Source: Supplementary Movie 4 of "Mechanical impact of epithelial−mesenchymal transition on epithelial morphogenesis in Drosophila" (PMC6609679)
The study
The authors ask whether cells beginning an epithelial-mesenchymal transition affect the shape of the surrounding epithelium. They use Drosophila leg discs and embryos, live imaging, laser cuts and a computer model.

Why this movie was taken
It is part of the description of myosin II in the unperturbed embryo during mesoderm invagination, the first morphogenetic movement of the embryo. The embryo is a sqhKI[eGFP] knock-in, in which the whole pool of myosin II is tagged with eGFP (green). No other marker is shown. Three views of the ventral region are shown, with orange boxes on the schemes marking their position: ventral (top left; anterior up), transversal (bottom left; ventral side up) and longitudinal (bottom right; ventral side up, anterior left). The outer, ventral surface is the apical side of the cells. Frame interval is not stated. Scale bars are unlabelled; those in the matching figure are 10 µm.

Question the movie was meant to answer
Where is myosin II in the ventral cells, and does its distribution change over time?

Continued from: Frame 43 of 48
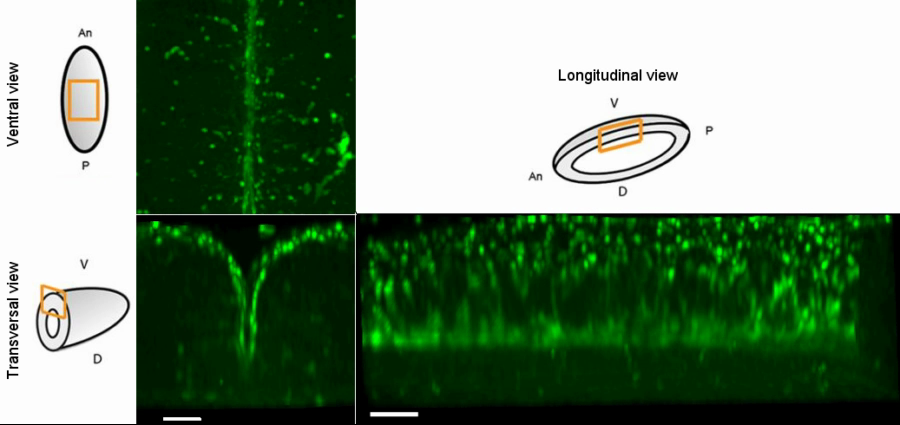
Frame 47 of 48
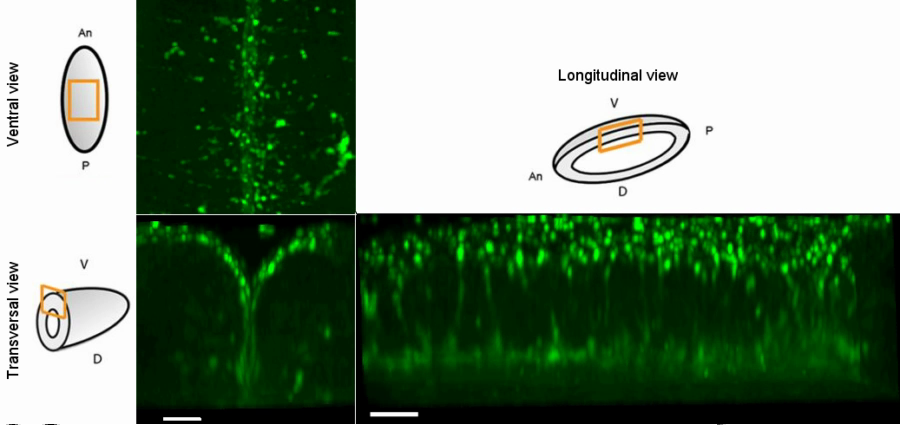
The mesoderm is now largely internalized, leaving strong myosin II mainly in the cells at the furrow lips. In the transverse section, bright signal ends where the lips converge. Below it the slit lengthens into a dim stalk of fine, nearly parallel strands, splaying slightly at depth, probably closely apposed walls. Lengthwise, the apical layer keeps descending but becomes fainter and more ragged, with one persistent mid-embryo focus travelling down with it. Depth loss may contribute, but disassembly of apical myosin remains probable.

Most clusters near the lips, which had been descending behind the floor, now come nearly to rest early in the interval while the floor and lower walls keep sinking. A large posterior group farther down stretches and fades, and a wider dim zone crossed by thin threads opens beneath the lips. From the ventral side, clusters beside the fading midline strip brighten and become more numerous, conspicuously in the posterior half but also anteriorly. Flanking ectoderm is probably being drawn in and building its own cortical or junctional myosin. A few deep spots also appear beside the stalk; whether they are lateral or basal is unclear without membranes.

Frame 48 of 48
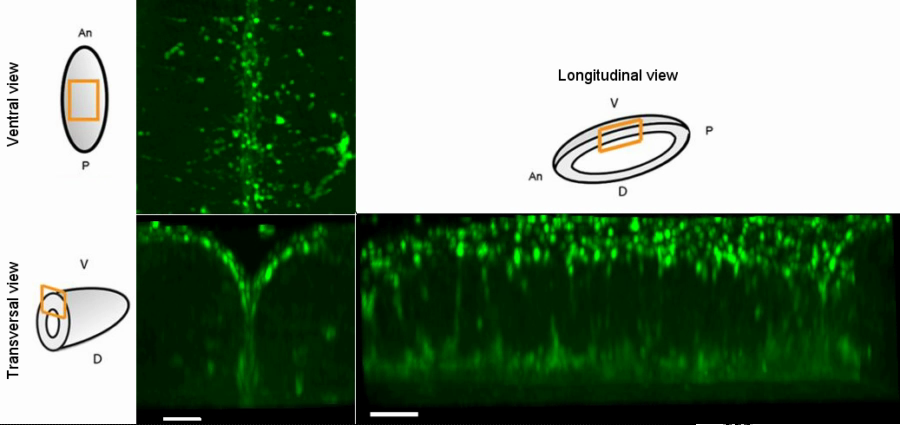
The mesoderm is still sinking, while the cells at the furrow lips hold their place with strong myosin II. Lengthwise, the persistent mid-embryo focus and the faint apical layer around it descend another small step, yet most bright lip clusters and one small spot midway down the slit barely move. The floor is therefore still drawing away from the lips, probably stretching or lengthening the walls between them. The layer is also approaching the straight lower edge of the signal. That edge has kept its position since the start of the movie, so it is the limit of the imaged volume; the cell bases are not seen here, and late cell shortening cannot be read from it.

In the transverse section the stalk grows dimmer and more diffuse, and a bright deep spot beside it fades, so the deep spots noted earlier give no evidence of a lasting basal build-up.

Across the movie, mesodermal myosin concentrates apically first while its basal haze is lost, then also along the lateral sides during folding, and both the apical and lateral populations weaken as the cells internalize.

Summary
The frame interval is not stated, so times are frame numbers. Mesoderm cells recruit myosin II to their apices, where, from other work, Rho1/Rok signalling activates it and junctions transmit the tension across the sheet. At frame 1, apical myosin is patchy and the tissue flat. It brightens by frame 7 with almost no folding, then fills a midline strip as a shallow groove appears at about frame 13. Over frames 7–19 the weak basal haze is lost beneath the midline but not beneath the flanks. By frames 19–23 the strip narrows, the groove becomes a bowl, and myosin also appears as separate lateral spots and streaks. These form a fan beneath the groove by frames 27–35, while the fold deepens into a U. At first the apical layer approaches upper lateral spots in mid-embryo, probably because upper cell bodies shorten there, while several deeper spots nearer the ends already move inward with the layer or ahead of it. From about frames 34–36 most upper spots travel with the layer too, fitting whole-cell translocation. The floor sinks about three times faster at frames 37–42 than at 28–32, as the furrow becomes a V and then a slit. Lateral, then internalized apical, signal weakens. From frame 43 the lip clusters nearly stop while the floor still sinks.

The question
In the ventral cells, myosin II is mainly apical at first, with a weak basal remnant, and its distribution does change. It builds into a continuous apical layer (frames 7–19) as the basal haze disappears from the mesoderm, then also accumulates along the apico-basal axis, faintly at frame 13, convincingly by frame 23 and extensively at frames 27–35. Apical and lateral populations dim late (frames 38–48), and basal myosin shows no lasting rise. The movie answers clearly that an apical pool is joined by a lateral one during folding. A membrane-labelled companion movie of the study shows a similar streak lying along a lateral membrane, which supports a lateral cortical pool. Junctional and medial apical pools still cannot be separated here. The late dimming is probably real: a static surface patch does not fade after about frame 34, and the floor dims by a third over a small depth change (frames 39–41). Scattering by folded tissue still prevents measuring how much is lost. Myosin concentration is not force, so this movie cannot tell whether the lateral pool pulls.

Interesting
First, the floor sinks fastest while apical and lateral myosin fade. In other work, acute Rho1 inhibition after a transitional stage no longer blocks invagination, although apical and lateral myosin are gone (PMC8896829), and disrupting the lateral ectoderm impairs the switch from constriction to invagination (PMC9081377). Stored elastic energy or ectodermal pushing could therefore drive the late phase here. Confidence is moderate. Cutting or relaxing ectoderm after frame 37, with cell-height tracking, would test it.

Second, lateral myosin appears near both ends of the longitudinal section before the middle (frames 19–30), and the middle stays weaker at its peak. Cells may differ in the timing of Rho1 activation, or respond to local tension. Confidence is low to moderate, since one section may miss cortices. Whole-volume imaging with membrane and Rho1 sensors in several embryos would test it.

Third, lip clusters descend until about frame 43 and then nearly stop while the floor keeps going, with thin myosin threads between. The walls may be stretching, with the lips acting as an anchored ring of flanking cells. Confidence is good for the separation and low for anchoring. Membrane tracking, a Snail reporter for cell identity and lip ablation would test it.

